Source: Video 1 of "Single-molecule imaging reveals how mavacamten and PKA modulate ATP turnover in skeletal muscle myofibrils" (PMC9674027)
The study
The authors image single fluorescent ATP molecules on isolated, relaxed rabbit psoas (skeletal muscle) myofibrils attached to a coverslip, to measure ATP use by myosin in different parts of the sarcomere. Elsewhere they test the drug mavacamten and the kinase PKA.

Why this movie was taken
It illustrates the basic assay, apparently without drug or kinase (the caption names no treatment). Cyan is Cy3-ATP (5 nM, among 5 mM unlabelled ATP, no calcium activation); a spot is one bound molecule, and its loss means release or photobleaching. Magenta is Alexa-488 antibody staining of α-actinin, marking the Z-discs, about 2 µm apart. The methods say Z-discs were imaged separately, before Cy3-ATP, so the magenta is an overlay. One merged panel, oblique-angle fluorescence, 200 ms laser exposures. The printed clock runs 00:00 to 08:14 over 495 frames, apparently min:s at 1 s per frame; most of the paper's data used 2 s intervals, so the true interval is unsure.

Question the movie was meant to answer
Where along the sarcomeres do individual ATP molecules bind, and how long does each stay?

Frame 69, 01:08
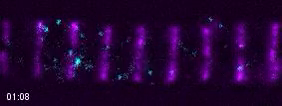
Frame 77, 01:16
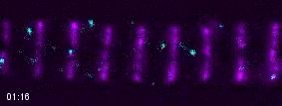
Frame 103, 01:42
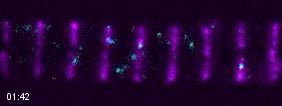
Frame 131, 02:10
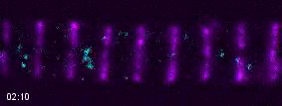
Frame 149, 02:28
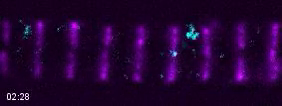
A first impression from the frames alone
The Z-discs that Cy3-nucleotide revisits are the ones with a visible gap in α-actinin, and many visits lie in or at the edge of the gap. Seen: the notes name the first, third and eighth Z-discs as recurrent sites, and these three have the clearest mid-height breaks in the stain. At the third, signal lies at or beside the gap at 01:08, 01:16, 01:24, 01:52, 02:35, 05:34, 05:52, 07:38, 07:59 and 08:14. The first is occupied next to its gap at 02:47-03:17 and the eighth at 02:21, 02:47, 04:32 and 05:10. Other visits, such as low on the eighth at 07:59, lie away from the gap. Inference: the gaps may mark a lengthwise cleft between two joined myofibrils, where leftover membrane, intermediate filaments or metabolic enzymes could bind nucleotide, or where ATP enters more easily. This would be a more specific explanation than Z-disc stickiness. A simpler possibility is that Cy3 spots are easier to see in the merge where the overlay is weak.

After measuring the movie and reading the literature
No strong ATP preference for Z-disc gaps
In one muscle myofibril, glowing ATP molecules did not land clearly more often in the gaps of the three broken Z-discs than elsewhere along them: one gap is busy, one nearly empty and one average, although a small preference could have been missed.

Tests that cannot be run come first: the paper has no second movie, the raw Cy3 channel is unavailable, and there is no membrane or desmin stain. What follows concerns three gaps in one myofibril.

The first reader proposed that fluorescent ATP returns to Z-discs whose α-actinin stain is broken, often in or beside the break. The movie's green channel carries Cy3 almost free of the stain, so this can be counted.

The breaks at the first, third and eighth discs are real and are the deepest of nine. Nucleotide does not follow them as a group. Of 359 events on these discs, 40 lay within three rows of a gap, against 44.8 expected from shuffling; the edges held 53 against 52.3. By disc, the gaps held 5 against 13.9, 20 against 14.8, and 15 against 15.6. All nine discs together, brighter events, later frames and small registration shifts were also null. Events in the three gaps did not last significantly longer. The named discs rank second, fourth and seventh of nine for revisits.

Several measurements lean the other way. The third gap is in the top 1% of Z-disc windows by detections. Its longer events number 10 against 4.9, p 0.04 before correcting for three discs. Mean Cy3 signal is slightly higher where stain is weaker, rho -0.21, though event density shows no relation. Very long events in the three gaps number 6 against 2.7, p 0.11. Some other discs have busy gap edges, without a significant pooled effect.

The cited frames fit at the third disc (9 of 10 within three rows), but not at the first (0 of 4 tested) or eighth (1 of 4). Half the third gap's detections fall in two short stretches, largely two long dwells.

Poor visibility is not the reason for the null: synthetic spots were detected equally in gaps, stain and A-band. With the real clustering kept, a twofold preference would be found 93% of the time, but a 1.5-fold one only 38%. A small preference therefore remains possible.

The paper assigns discarded localisations to other ATP-binding proteins, such as those in the Z-disc, but none of its figures tests gaps. Plectin occupies similar gaps, so a cleft is plausible, but its contents here and any link to nucleotide are untested.

Conclusion: the gaps and one busy gap are seen; a general, strong gap preference is not.

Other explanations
1. Cleft material or easier ATP entry makes gaps a general binding site (about 10%). FOR: Z3; weak negative relation of mean signal to stain; long-event excess, not significant; plectin and desmin recruitment occur at such gaps (PMC10177080). AGAINST: Z1 depleted, Z8 average, pooled p 0.63, nine-disc p 0.63. A preference below twofold is not excluded; the cause is untested.
2. A special site at the Z3 gap only (about 10%; overlaps the best explanation). FOR: dwells of 23 and 27 frames at nearly the same place (x 70.1 and 69.4, y 51.2-51.3) and short visits. AGAINST: visits also use a second position about 4 px away; p 0.04 fails correction for three discs; other sites outside gaps are as often revisited. Blinking could split stays (inference).
3. Spots easier to see under weak overlay (under 5% for the measurement). AGAINST: synthetic spots are detected equally. It may have guided the reader's eye (untested).
4. Misregistration hides a relation (about 5%). AGAINST: ±3 px shifts remain null; larger errors untested.
5. Antibody blocks Cy3 in stained parts (about 5%). FOR: mean-signal rho -0.21. AGAINST: event-density rho 0.001. No unstained control.

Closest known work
Nearest: PMC9674027 (opened): same assay and movie; attributes discarded localisations to other ATP-binding proteins such as those in the Z-disc. What is left beyond it is only a negative test of three gaps in one myofibril.
PMC12232901 (opened in passages): same method in cardiac myofibrils, events outside A-band areas excluded; no gap analysis in the passages read.
PMC10177080 (opened in passages): lateral gaps between α-actinin-labelled Z-discs contain plectin; no nucleotide in the passages read.
PMC12717161 (not opened, abstract only): Cy3-ATP pulse-chase in porcine cardiac myofibrils.
Searches found nothing closer.

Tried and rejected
A small-kernel detector (sigma 1.6) split blurred spots (5016 events); a wider kernel (4147 events) still fragments diffuse clouds, so events are not molecule counts. Same-row mid-sarcomere controls, brighter, longer and later subsets, ±3/±7 row windows, registration shifts, dwell times and all nine dips did not rescue a gap rule. My first power estimate (0.77 per disc at twofold) assumed independent events; the version keeping real clustering replaces it. Side note: 22% of events lay within a tenth of a sarcomere of a Z-disc centre, against the paper's roughly 6% outside zones; unfiltered spots and a compressed, display-scaled movie make this an uneven comparison.

